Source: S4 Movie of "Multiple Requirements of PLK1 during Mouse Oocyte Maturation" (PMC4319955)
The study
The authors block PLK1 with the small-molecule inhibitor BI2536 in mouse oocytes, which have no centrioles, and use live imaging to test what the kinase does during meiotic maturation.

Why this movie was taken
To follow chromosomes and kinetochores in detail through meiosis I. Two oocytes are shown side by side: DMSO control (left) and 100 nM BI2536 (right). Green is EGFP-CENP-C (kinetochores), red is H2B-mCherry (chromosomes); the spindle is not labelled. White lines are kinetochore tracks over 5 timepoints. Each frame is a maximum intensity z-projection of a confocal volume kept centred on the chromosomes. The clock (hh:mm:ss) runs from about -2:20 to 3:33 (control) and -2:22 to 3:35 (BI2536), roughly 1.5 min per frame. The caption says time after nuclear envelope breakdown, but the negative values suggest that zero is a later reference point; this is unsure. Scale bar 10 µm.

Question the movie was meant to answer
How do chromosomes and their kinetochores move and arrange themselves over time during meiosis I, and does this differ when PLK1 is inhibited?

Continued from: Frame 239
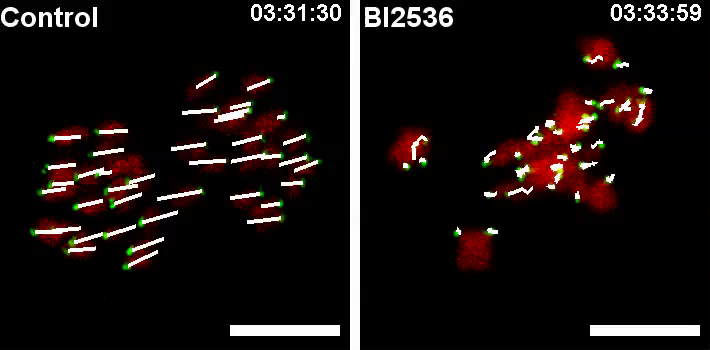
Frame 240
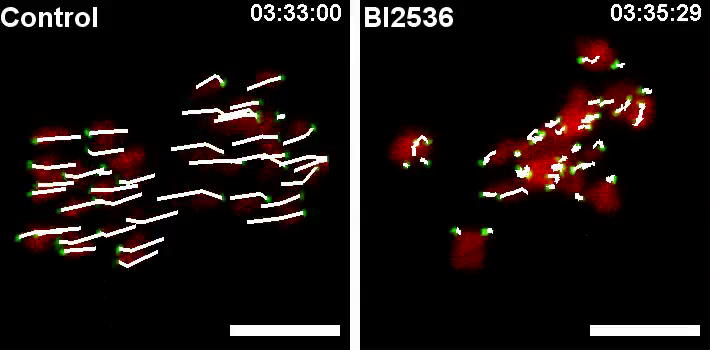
Anaphase I continues in the control oocyte, and its homologues are now clearly apart. The kinetochore-free gap between the sets widens from about 6 to nearly 9 µm in 1.5 minutes. Many leading kinetochores advance only about 1–2 µm, somewhat slower than before, while some trailing foci on the right cover about 2 µm and close up on the leaders. In the right set, several upper tracks bend down and outer lower ones bend up, probably converging on a spindle pole, although slight spindle rotation could add to this. One chromosome at the inner side of the left set fails to advance with its neighbours, drifting sideways, so segregation is not perfectly uniform, but no chromosome clearly remains between the sets.

Without PLK1 activity, kinetochores still only jitter, and the lowest body keeps both foci facing the central mass. Chromosome transport survived inhibition, but stable biorientation and homologue separation did not follow by the movie's end; whether anaphase is blocked or only delayed remains open.

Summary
In meiosis I, kinetochores must connect each bivalent's homologues to opposite spindle poles before cohesin cleavage lets them part. Centrioles are absent and the spindle is unlabelled, so its state is inferred from CENP-C tracks.

In the control, bivalents individualise and spread around a central region, kinetochores mostly inward (-2:20 to -0:28). A shared axis emerges from about -0:20 and is strong by 0:00, probably marking spindle bipolarisation. Bivalents shuttle along it, congress from about 0:13 and form a loose plate by 0:37, which tightens by about 2:00 despite continued stretching and recoil. Homologues begin separating around 3:28 and form two sets by 3:31, each with close to 20 CENP-C foci.

With PLK1 inhibited, chromatin starts clumped and individualises slowly into a hollow ring with inward-facing kinetochores. Chromosomes still travel, one about 10 µm between 0:42 and 0:52. The ring collapses inward around 1:25 and a partial axis appears, fades by about 2:10 and weakly returns. From about 2:00, chromosomes remain stranded around a compact mass, without anaphase by 3:35.

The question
The movie answers this partly. It clearly shows different chromosome behaviour: control kinetochores progress from mixed local movement (-0:57) to shared-axis shuttling (0:13), a plate (1:59) and separated sets (3:33). With BI2536, kinetochores keep moving but occupy a ring (0:13), then a disordered mass with outliers (1:59, 3:35). Inhibition therefore probably delays bipolar organisation and impairs biorientation more than it blocks microtubule engagement itself. The companion spindle movie fits this: the inhibited spindle stays round until about 4 h after envelope breakdown and then elongates, against about 1.5–2.5 h in the control. In other work, PLK1 inhibition gives transient monopolar spindles and late bipolarity (PMC4501430).

One oocyte per condition, projected pairs and an unseen spindle prevent a firm mechanism. This movie cannot separate failed anaphase-promoting complex activation from checkpoint arrest or delay; in the companion securin movie, securin persists even when a checkpoint inhibitor is added to BI2536, which favours an activation defect beyond the checkpoint. Zero matches the control's axis formation better than envelope breakdown, so matched clocks may not mean matched stages.

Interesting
1. Inhibited bivalents move with both kinetochores side by side and leading (about 10 µm, 0:42 to 0:52). Both homologues may be attached toward one side. The movement is clear, the attachment type only moderately likely. Cold-stable microtubule imaging with 3D pair tracking would test it.

2. Early inhibited kinetochores carry faint, sometimes elongated CENP-C signals extending away from the chromatin (-2:20 to about -0:15). Centromeres may be unusually stretchable under pulling. Confidence is low: one compact focus stays away from all chromatin for about an hour, so detached protein or out-of-view links are real alternatives. Centromeric DNA labelling, with brief nocodazole to test for recoil, would distinguish these.

3. A control bivalent lies outside the plate from 2:59 to 3:27, yet segregation starts around 3:28. Its kinetochores face the near pole and the plate, so it may be bioriented though off-centre, and both sets end with similar focus numbers. Oocytes may tolerate imperfect alignment, as other work suggests (PMC3898714). Confidence is moderate for the misalignment, low for its consequence. Continuous 3D tracking with a MAD2 or securin reporter would test whether misalignment delays anaphase.

